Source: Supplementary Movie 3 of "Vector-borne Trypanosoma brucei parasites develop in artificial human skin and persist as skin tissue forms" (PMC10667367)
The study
The authors build a skin equivalent from primary human fibroblasts in compressed collagen with a keratinocyte epidermis, let infected tsetse flies bite it, and follow the injected trypanosomes over days.

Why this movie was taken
It belongs to the tests of which life cycle stages the parasites can form in the skin. The strain is pleomorphic T. brucei EATRO 1125 AnTat 1.1 with two reporters: tdTomato, expressed in all life cycle stages, and GFP::PAD1UTR, a nucleus-targeted GFP reporting the stumpy-stage marker PAD1. The skin was cultured for 7 days after the bites. Fluorescence stereomicroscope, one greyscale circular field, about 1 min at 4 frames per second by the legend, played at 3x; a clock is printed at top left. The label 'PAD1' is on the first frame and 'tdTomato' on the last, presumably naming the channel shown; when it switches is not stated. No scale bar.

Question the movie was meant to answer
Is there PAD1 reporter signal among the trypanosomes in the skin equivalent at 7 days, and what is seen in each channel?

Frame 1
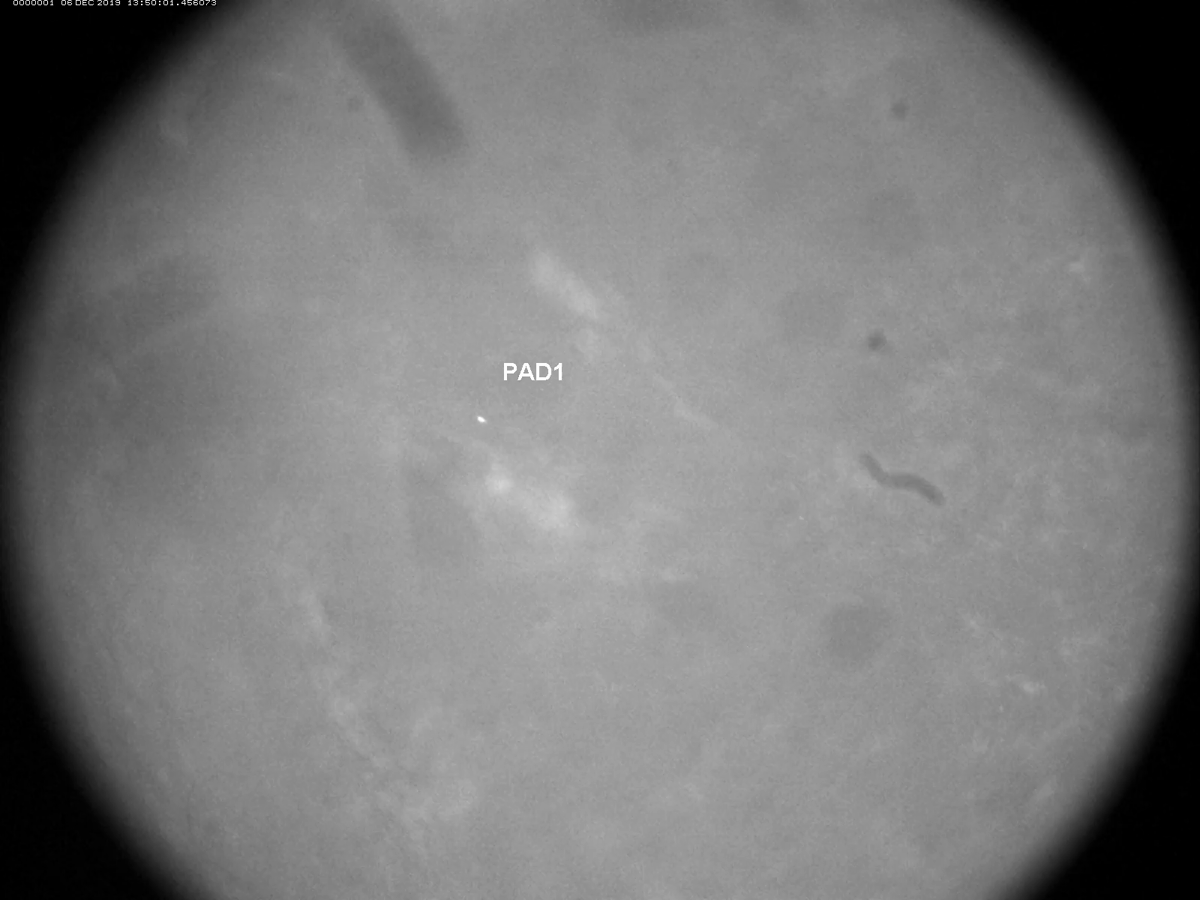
The system is a human skin equivalent, with primary fibroblasts in compressed collagen beneath a keratinocyte epidermis, seven days after infected tsetse flies injected metacyclic trypanosomes. Metacyclics arrive cell-cycle arrested and normally become proliferating forms in the mammalian host. In blood infections and culture, slender cells of pleomorphic strains sense rising density through a quorum-sensing signal, stop dividing and become stumpy, a stage expressing PAD1 and prepared for life in the fly. Here, the PAD1 3′UTR controls a nucleus-targeted GFP, so a parasite that has switched on this control should show a small glowing nucleus, whereas tdTomato should fill every parasite whatever its stage. Comparing the two asks whether skin-dwelling trypanosomes enter the stumpy programme.

In the presumed PAD1 channel, almost no tissue-resident parasite stands out as reporter-positive: one sharp, compact point is visible beside the label, small enough to be a GFP-filled nucleus. It could equally be an autofluorescent particle, and one still frame cannot separate them; swimming-like motion or a matching tdTomato cell body would. The diffuse, patchy and fibrous glow is probably collagen and host-cell autofluorescence. Parasites lacking reporter would be invisible here, so the near-empty field says nothing yet about how many trypanosomes live in this skin.

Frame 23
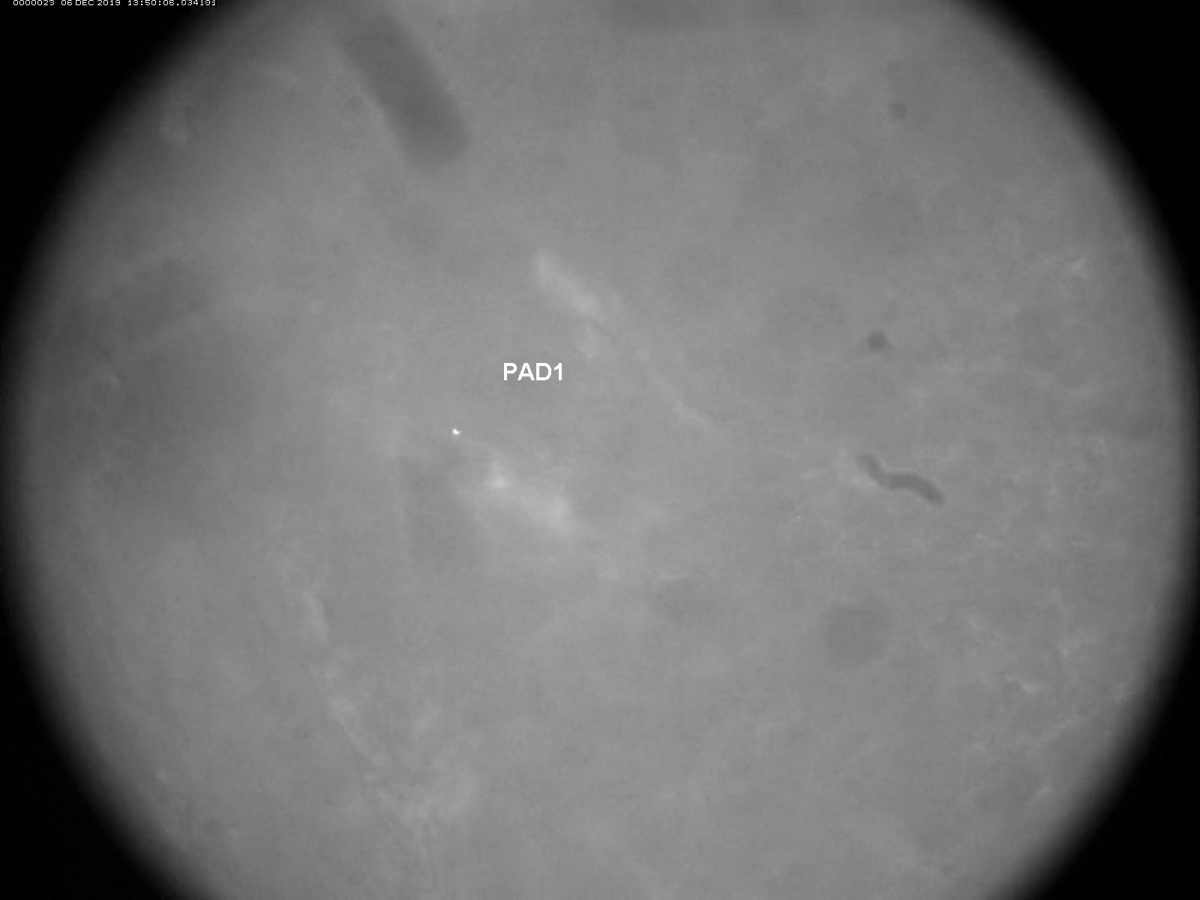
The compact point is probably the nucleus of a living trypanosome that has switched on the PAD1 reporter. Over these 4.6 seconds it moves five or six of its own widths while the surrounding tissue features hold their places, so drift of the skin is not carrying it. It first wavers near its starting place, steps back and forth, then moves away from the label more quickly between about 3 and 4 seconds. This answers part of the earlier doubt: a fixed autofluorescent particle no longer fits, although a loose particle nudged by an unlabelled parasite remains possible.

Trypanosomes swim by sending waves along the attached flagellum, and in other work about half of the persistent swimmers in collagen networks reversed the beat and swam backwards (PMC3499580), which could produce such back-and-forth steps. The reporter fills only the nucleus, so the beating body stays unseen. Reporter GFP has to be made and to mature, probably over hours, so this cell would have entered the programme well before filming. No other convincing moving nucleus appears.

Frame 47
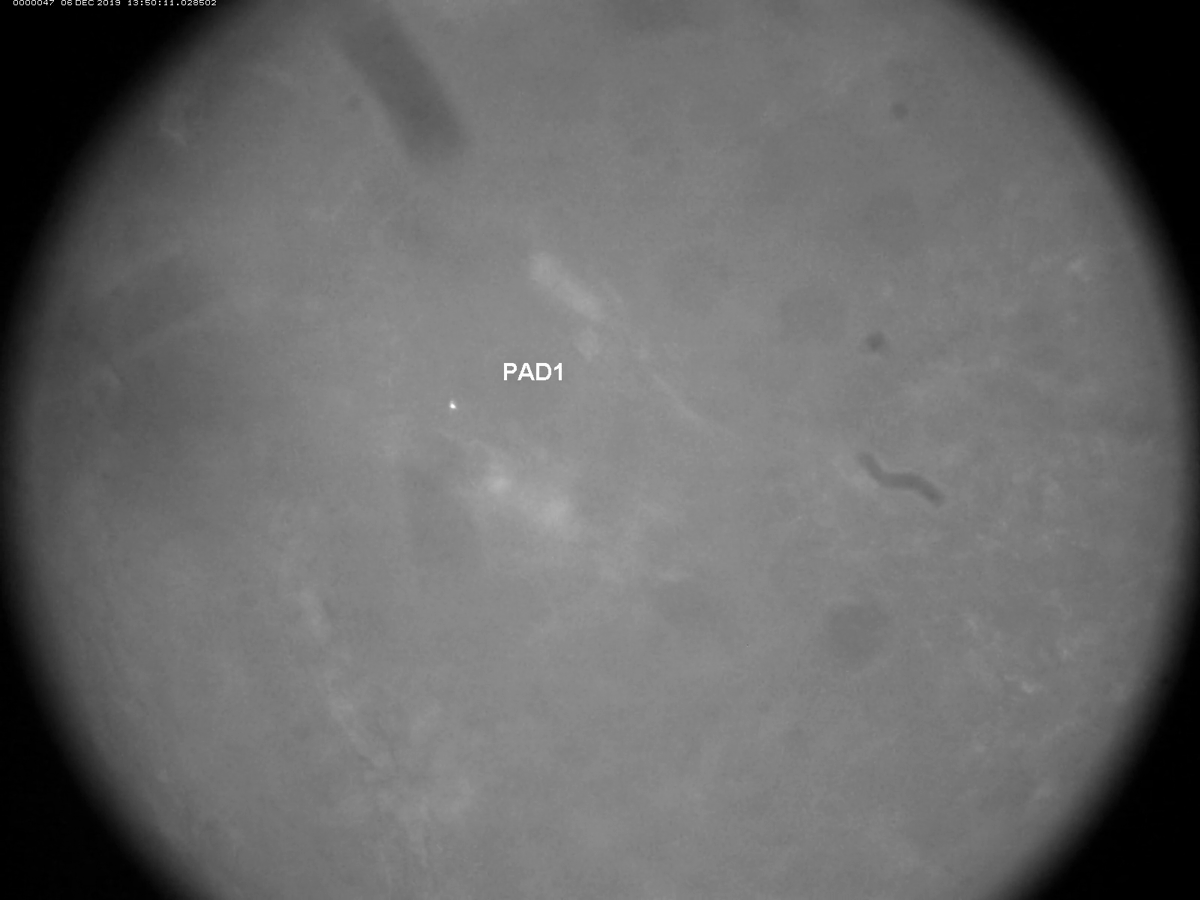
The PAD1-reporter-positive cell makes a quick burst and then nearly stops, as expected of a trypanosome that beats constantly but finds room only now and then in the collagen. Its nucleus stays put for the first second, then moves away from the autofluorescent patch between about 1 and 2 seconds, covering three to four of its own widths. It then holds its place with small reversals for more than a second before creeping on the same way. In five seconds it has shifted about five widths, much as in the previous interval, though it has turned onto a new heading. This stop-and-go against still tissue strengthens the case for a swimming parasite, though an unlabelled neighbour pushing a particle is not excluded. Fibres may block or deflect the body until a gap allows it through, or the unseen body may simply bend in place and carry its nucleus along.

The reporter stays bright while the surrounding glow dims, probably through bleaching or a focus change. No second moving nucleus appears, so expression looks uncommon in this plane. The signal reports PAD1-type regulation; body shape and cell-cycle arrest, which would establish a mature stumpy form, cannot be read here.

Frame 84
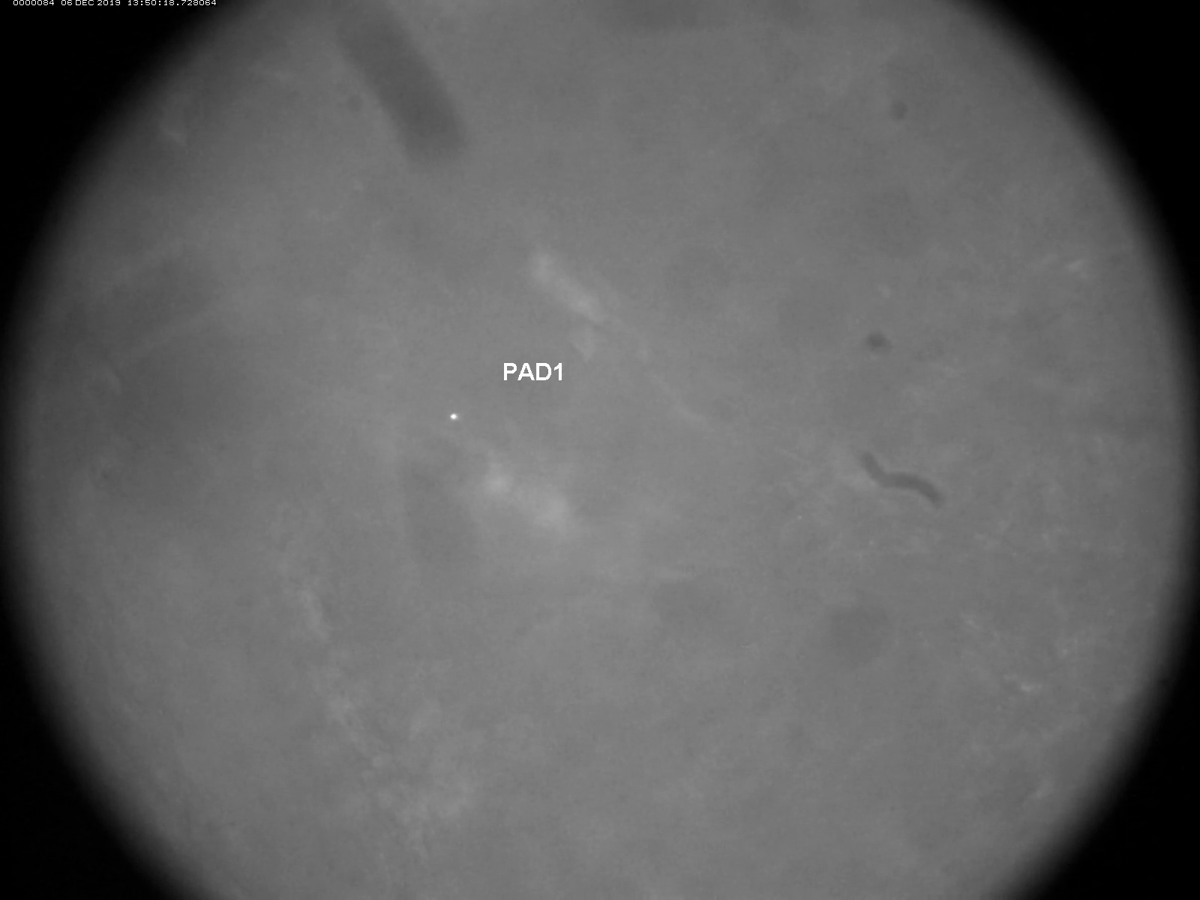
The PAD1-reporter-positive cell now looks more tightly held than before. Its nucleus stays in place for nearly four seconds, then takes two small steps with a pause between them, shifting only about twice its own width in 7.7 seconds. The steps go back toward the autofluorescent patch, reversing the earlier creep, while the patch and the surrounding matrix stay put, so tissue drift does not explain them. Pausing, stepping and turning back fit a trypanosome confined in a small gap in the collagen, with the flagellum probably beating against fibres that give it little room. Stumpy cells are also reported to swim slowly and mostly tumble (PMC4752354), but confinement alone could account for this. So little movement also makes a jostled particle somewhat harder to exclude.

The nucleus stays bright as the tissue glow fades further, so this signal outlasts the background. Still no second moving nucleus appears, and the tdTomato population remains unseen.

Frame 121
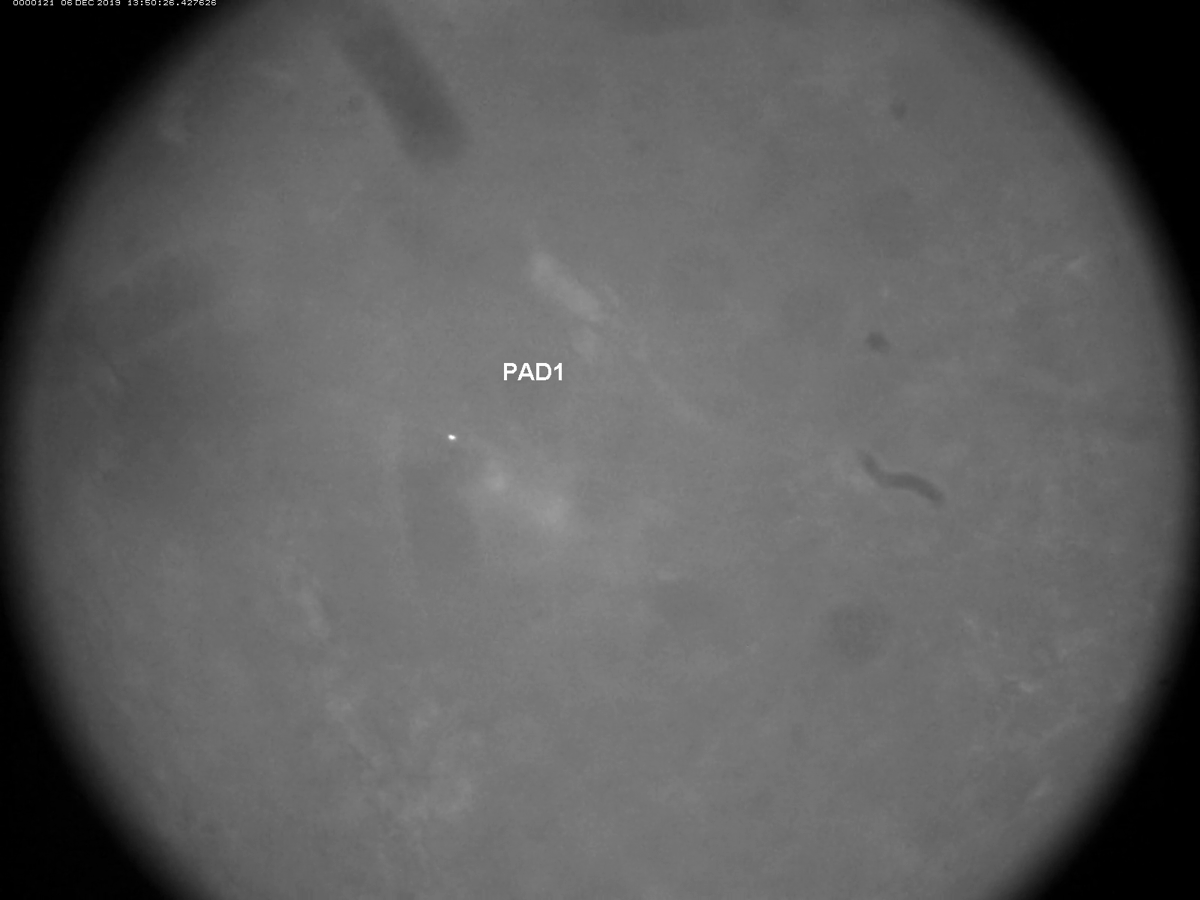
The PAD1-reporter-positive cell is moving more freely again, probably after its beating body found some slack in the collagen mesh. The nucleus first edges away from the autofluorescent patch, then makes its largest step back toward it between about 1 and 2.5 seconds. After a pause it takes a second step the same way, then makes a small sideways jog that partly reverses. Its net shift is about four times its own width in 7.7 seconds, and the wandering path is about three times longer than that, against still tissue, so the tight hold noted earlier was temporary.

The signal is often slightly elongated, as it was in the first seconds of the movie and less so while the cell was held, and its long axis changes from moment to moment. An oval nucleus turning with a rocking or rolling body would do this, as would rapid jolts within an exposure. Either suggests flagellar beating even when net progress is slow, although a tumbling, nudged particle remains possible. The persistently sharp nucleus shows the cell staying near the focal plane. No second moving reporter-positive nucleus appears.

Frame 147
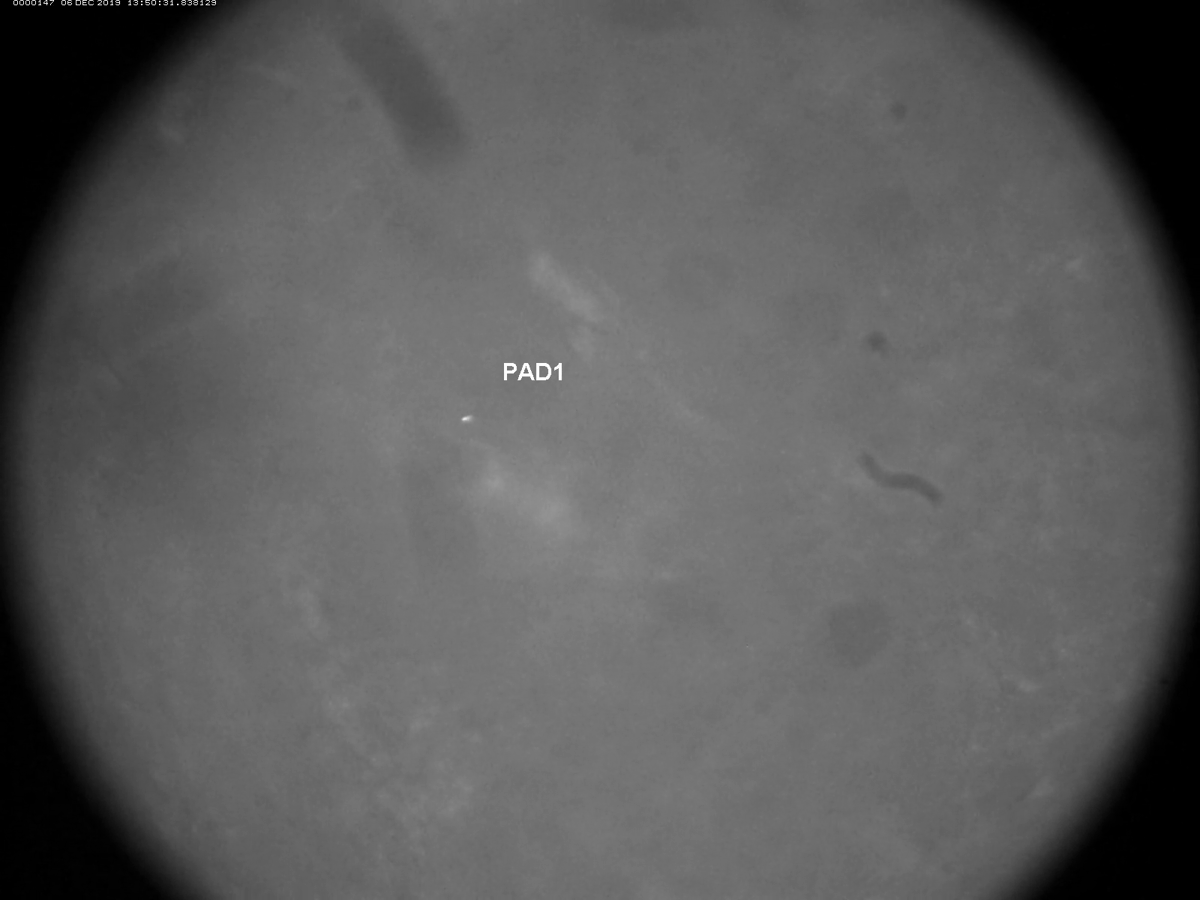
The PAD1-reporter-positive cell makes a short run in a steady direction, as if its beating body had found a passable gap between collagen fibres. The nucleus jitters in place for well over a second, moves off, is fastest between roughly 2 and 3 seconds, then slows and stalls. It shows no clear reversal once under way and ends between four and five of its own widths away, skirting the autofluorescent patch rather than closing on it and returning near where it was first seen, while the tissue stays put. If the nucleus is 2 to 3 µm across, the fastest second reaches very roughly 5 to 8 µm per second and the whole interval averages about 2, against maxima of 23 µm per second in dilute collagen in other work (PMC3499580). The matrix is probably still limiting it, although bending of a body held in place could also carry its nucleus this far.

The elongated signal turns from upright early in the run to nearly crosswise at the end, and stays elongated after progress stops. Smear from forward travel therefore cannot explain it; a rocking or turning nucleus probably does, with beating continuing in place. A sustained run also makes passive jostling less likely. No second moving reporter-positive nucleus appears.

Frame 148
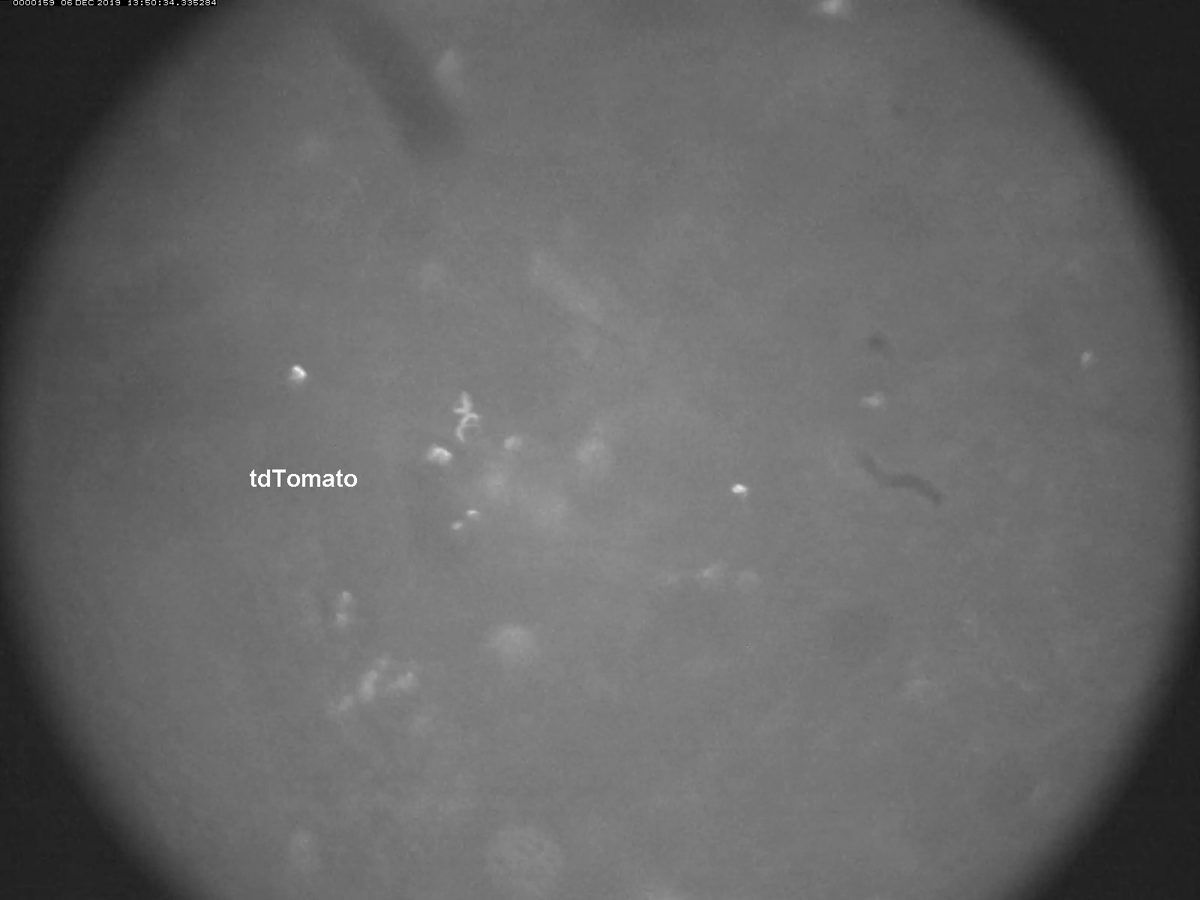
The skin still holds a scattered trypanosome population at day 7, and most of it shows no detectable PAD1 reporter. The same tissue landmarks stay in place as the view changes to tdTomato, so the parasites appear through the channel switch, not by arriving. A dozen or so distinct signals now stand out, some clustered, and blurred ones probably lie at other depths.

Curved, elongated tdTomato bodies lie where the PAD1-positive nucleus was 2.5 seconds earlier, and the nucleus's whole earlier path fits within about one body length of them. A parasite bending and shuttling in place could therefore account for most of that movement, and a nudged particle becomes unlikely. At least two bodies appear to overlap there, so the nucleus's owner cannot be assigned. Equally bright tdTomato cells nearby gave no PAD1 signal, which argues against bleed-through.

Entry into the stumpy programme therefore looks uncommon in this field, perhaps because too little quorum signal accumulates. The negative cells could be slender or another non-stumpy form, and faint or out-of-focus nuclei may be missed. Some compact signals still need motion to confirm them as parasites, and a few faint ones overlie glow already present in the PAD1 channel, so they may be autofluorescence.

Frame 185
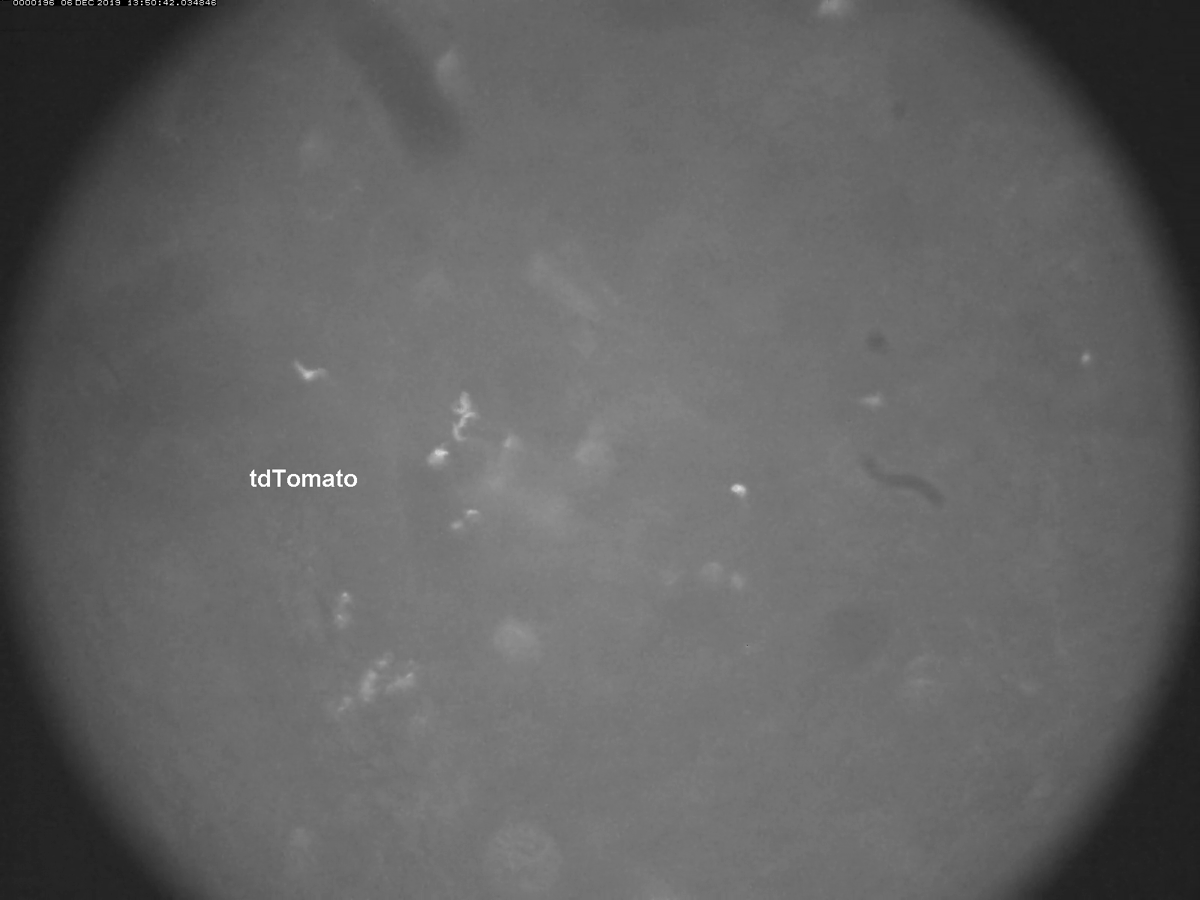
Several tdTomato-labelled trypanosomes are alive and flexing but hardly travel over these 7.7 seconds, so their beating is producing bending rather than progress. The cell just above the label looks compact at first, lengthens obliquely, shortens again, then opens into a wavy and finally V-shaped body while keeping to its spot. That shape change settles the earlier doubt for this signal: it is a parasite, and it showed no detectable PAD1 reporter. Its early compactness was probably a coiled or end-on body, so a short outline here does not mean a stumpy cell. The bright body next to the overlapping pair also flexes, rounding up and then opening again. A fainter, blurred cell in the row beyond the autofluorescent patch slips about half a body length toward its neighbours in the first two seconds and then stays there.

Where the PAD1-positive nucleus was last seen, the lower body goes from a curl to a short segment, then an S-bend, while the forked upper one changes less. The fork could be two crossed cells or one dividing; the frames cannot tell. Surrounding collagen probably blocks progress, although cells may also be tethered. The granular clusters farther below keep their pattern as rigidly as fixed tissue marks do, so they may be tightly held or inactive cells, or not parasites at all.

